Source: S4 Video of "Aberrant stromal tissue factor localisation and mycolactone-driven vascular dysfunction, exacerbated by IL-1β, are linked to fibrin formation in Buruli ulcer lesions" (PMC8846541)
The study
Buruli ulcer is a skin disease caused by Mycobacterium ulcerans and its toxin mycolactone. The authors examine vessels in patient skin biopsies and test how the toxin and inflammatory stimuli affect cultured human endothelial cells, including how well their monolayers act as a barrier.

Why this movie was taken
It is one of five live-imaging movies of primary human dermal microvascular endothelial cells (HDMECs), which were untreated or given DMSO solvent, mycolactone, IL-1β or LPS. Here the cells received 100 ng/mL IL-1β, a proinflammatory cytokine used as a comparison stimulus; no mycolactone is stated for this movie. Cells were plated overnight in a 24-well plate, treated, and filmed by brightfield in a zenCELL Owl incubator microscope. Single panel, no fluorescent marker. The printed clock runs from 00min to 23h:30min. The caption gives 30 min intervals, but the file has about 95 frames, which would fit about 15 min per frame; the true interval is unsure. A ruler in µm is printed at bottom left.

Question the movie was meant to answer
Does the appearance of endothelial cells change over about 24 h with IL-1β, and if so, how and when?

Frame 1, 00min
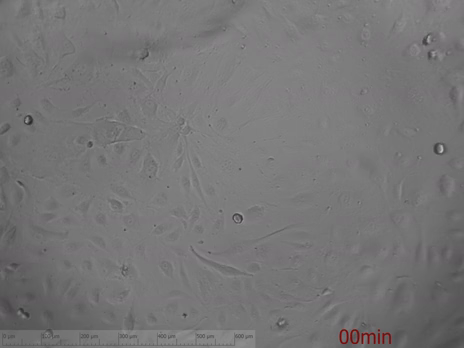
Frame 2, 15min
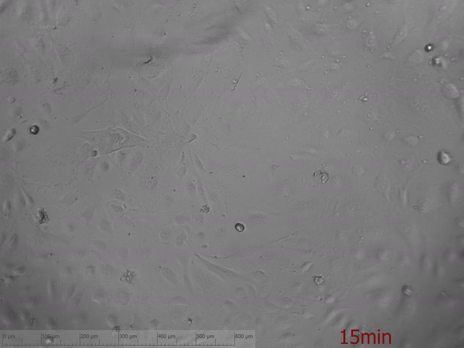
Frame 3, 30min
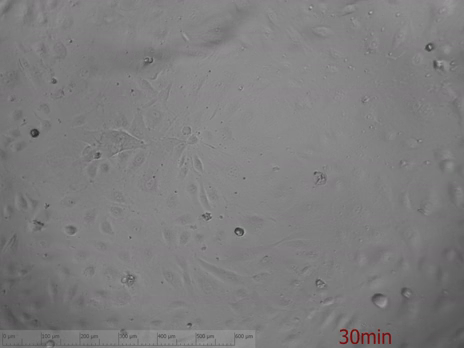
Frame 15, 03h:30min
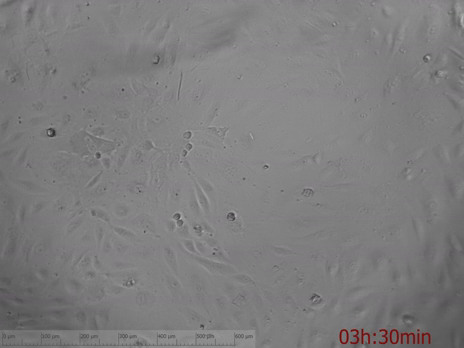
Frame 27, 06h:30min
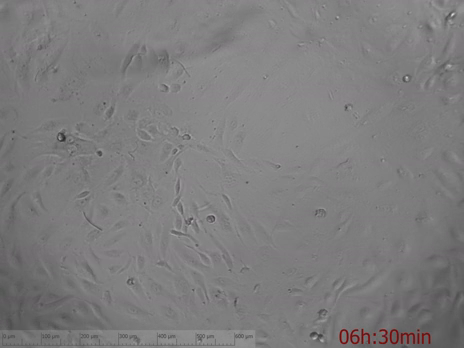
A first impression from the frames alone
The strong spindle response cannot be assigned to IL-1β because the companion mycolactone file holds the same footage. From the notes, not visible in this file alone: the movie filed for mycolactone matches this one frame for frame, while the LPS movie stays flat. Seen here: broad cells give way to many spindles from about 10.5-15 h onward. Known from the cited work: mycolactone elongates HDMECs on a similar schedule. Inference: if this well really received IL-1β, two different stimuli may converge on one shape; if it received mycolactone, the IL-1β response is missing from the record. LPS and IL-1β often share MyD88 and NF-κB signalling, so a flat LPS layer makes the identity question sharper, although LPS receptor level and dose could differ.

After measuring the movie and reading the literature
The IL-1β movie repeats the mycolactone movie
The movie labelled IL-1β shows the same single well as the movie labelled mycolactone, and the paper's own figure labels that field mycolactone while showing different, less spindly cells for IL-1β, so the movie very probably says nothing about IL-1β.

What these cells received cannot be proved here: no acquisition metadata or true IL-1β recording is available. What can be shown is that the IL-1β movie is not an independent recording.

In one filmed well, flat broad endothelial cells become thin scattered spindles with bare ground between them. Strong-edge area, a proxy, rises 4.7-fold with its midpoint near 13 h; untreated, DMSO and LPS movies rise 1.8- to 2.4-fold. LPS is thus not flat, as the reader said, but behaves like the controls.

The reader was right that the mycolactone file holds the same footage. All 95 of 95 frames match their own number, with correlations of 0.991 or more; the nine other movie pairs stay below 0.08. Twenty-five frames decode identically and the other 70 differ as two compressions would. Fine detail is shared (median 0.947, against 0.17 between consecutive frames), which two wells could not produce, and the clocks agree. So these files cannot show two stimuli converging on one shape.

Which label is right? Fig 5D points to mycolactone. Its MYC panel is a crop of this field: 11 hand-paired landmarks fit with 5.0 px rms error, against at least 35.7 px in 20,000 shuffles, although two landmarks miss by 9-11 px. An unpaired search found the same place, frame 95, but with only moderate strength (z 2.7-3.5); the LPS panel was found in the LPS movie strongly (z 8.5). The IL-1β panel was not found in this movie (z 0.6). It did score z 3.1 in the LPS movie and 2.2 in the untreated one, so the search alone is weak; on viewing, neither place matches. The IL-1β panel shows mostly broad cells with some thin or aligned ones. The text describes this elongation for mycolactone, and the group's later study quantifies it (PMC11801798).

The best explanation, about 93%, is that the mycolactone recording was deposited twice and the IL-1β recording is missing. That is inference from the authors' labels, and how it happened is untested. It does not mean that IL-1β has no effect: the paper shows raised permeability and some elongation with broken VE-cadherin in fixed cells, and HUVECs change shape over days (PMC6869467). Viability at 24 h does not separate the treatments.

The contrast with LPS therefore poses no signalling puzzle. The biology is already published as mycolactone's; only the duplicate file is left, with no correction found in PMC.

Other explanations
1. The well really received IL-1β, and S3 and the MYC panel are mislabelled (about 0.04). For: the S4 caption; some elongation with IL-1β in Fig 6A. Against: two published labels, S3 and Fig 5D MYC, say mycolactone, and Fig 5D shows another field for IL-1β.
2. Two wells converge on one shape in these two files (below 0.001). Excluded by shared pixel-scale detail and 25 byte-identical frames. Whether IL-1β and mycolactone can converge in other wells is not tested.
3. Swap in the PMC copy or the download, not by the authors (about 0.03). Serving one file twice is ruled out by 70 of 95 frames that differ slightly; a swap upstream of this task is not testable. It would leave the biological conclusion unchanged.
4. Focus drift makes cells look spindly (below 0.03 as full explanation). For: edge area also rises 1.8-2.4 times in 3 of 3 distinct comparison movies. Against: individual thin cells with bare gaps are resolved.

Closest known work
Nearest: PMC8846541 (source, opened): the same footage already appears as MYC; left as new only is that the S4 file repeats it.
PMC11801798 (opened): same laboratory, HDMECs, 10 ng/mL mycolactone, elongation from 8 h, 51.6% elongated and length/width quadrupled at 24 h. Same phenotype; no IL-1β morphology in the passages read.
PMC6869467 (opened): HUVECs with IL-1β alone lose contacts by day 2 and change shape by day 5, less explicitly than with TGF-β2. Same stimulus, other cells, much slower.
PMC4504485 (abstract only): mycolactone depletes thrombomodulin in dermal endothelial cells; no shape test read.

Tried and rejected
Time-shifted or spliced reuse: rejected, 95 of 95 best matches are same-frame. Similar but separate wells: rejected by shared pixel-scale detail. Other pairs sharing footage: 0 of 9. The jump at frames 1-2 is not specific to these files. 'LPS stays flat' taken literally: rejected.
Results against me in the unpaired search: the IL-1β panel scored nominally high in S5 (z 3.1, 0/60 nulls, frame 93) and moderately in S1 (z 2.2, 2/60), close to the z 2.7-3.5 of the true MYC match, so this test alone is weak. The two hits were viewed: S5 there shows the large dark cell group at the right edge, and S1 shows granular debris patches, neither seen in the panel. I reject both by eye. These would not rescue S4 as IL-1β in any case. No cell-by-cell elongation was measured. The figure file was not in the sandbox, so panel positions were read by eye.

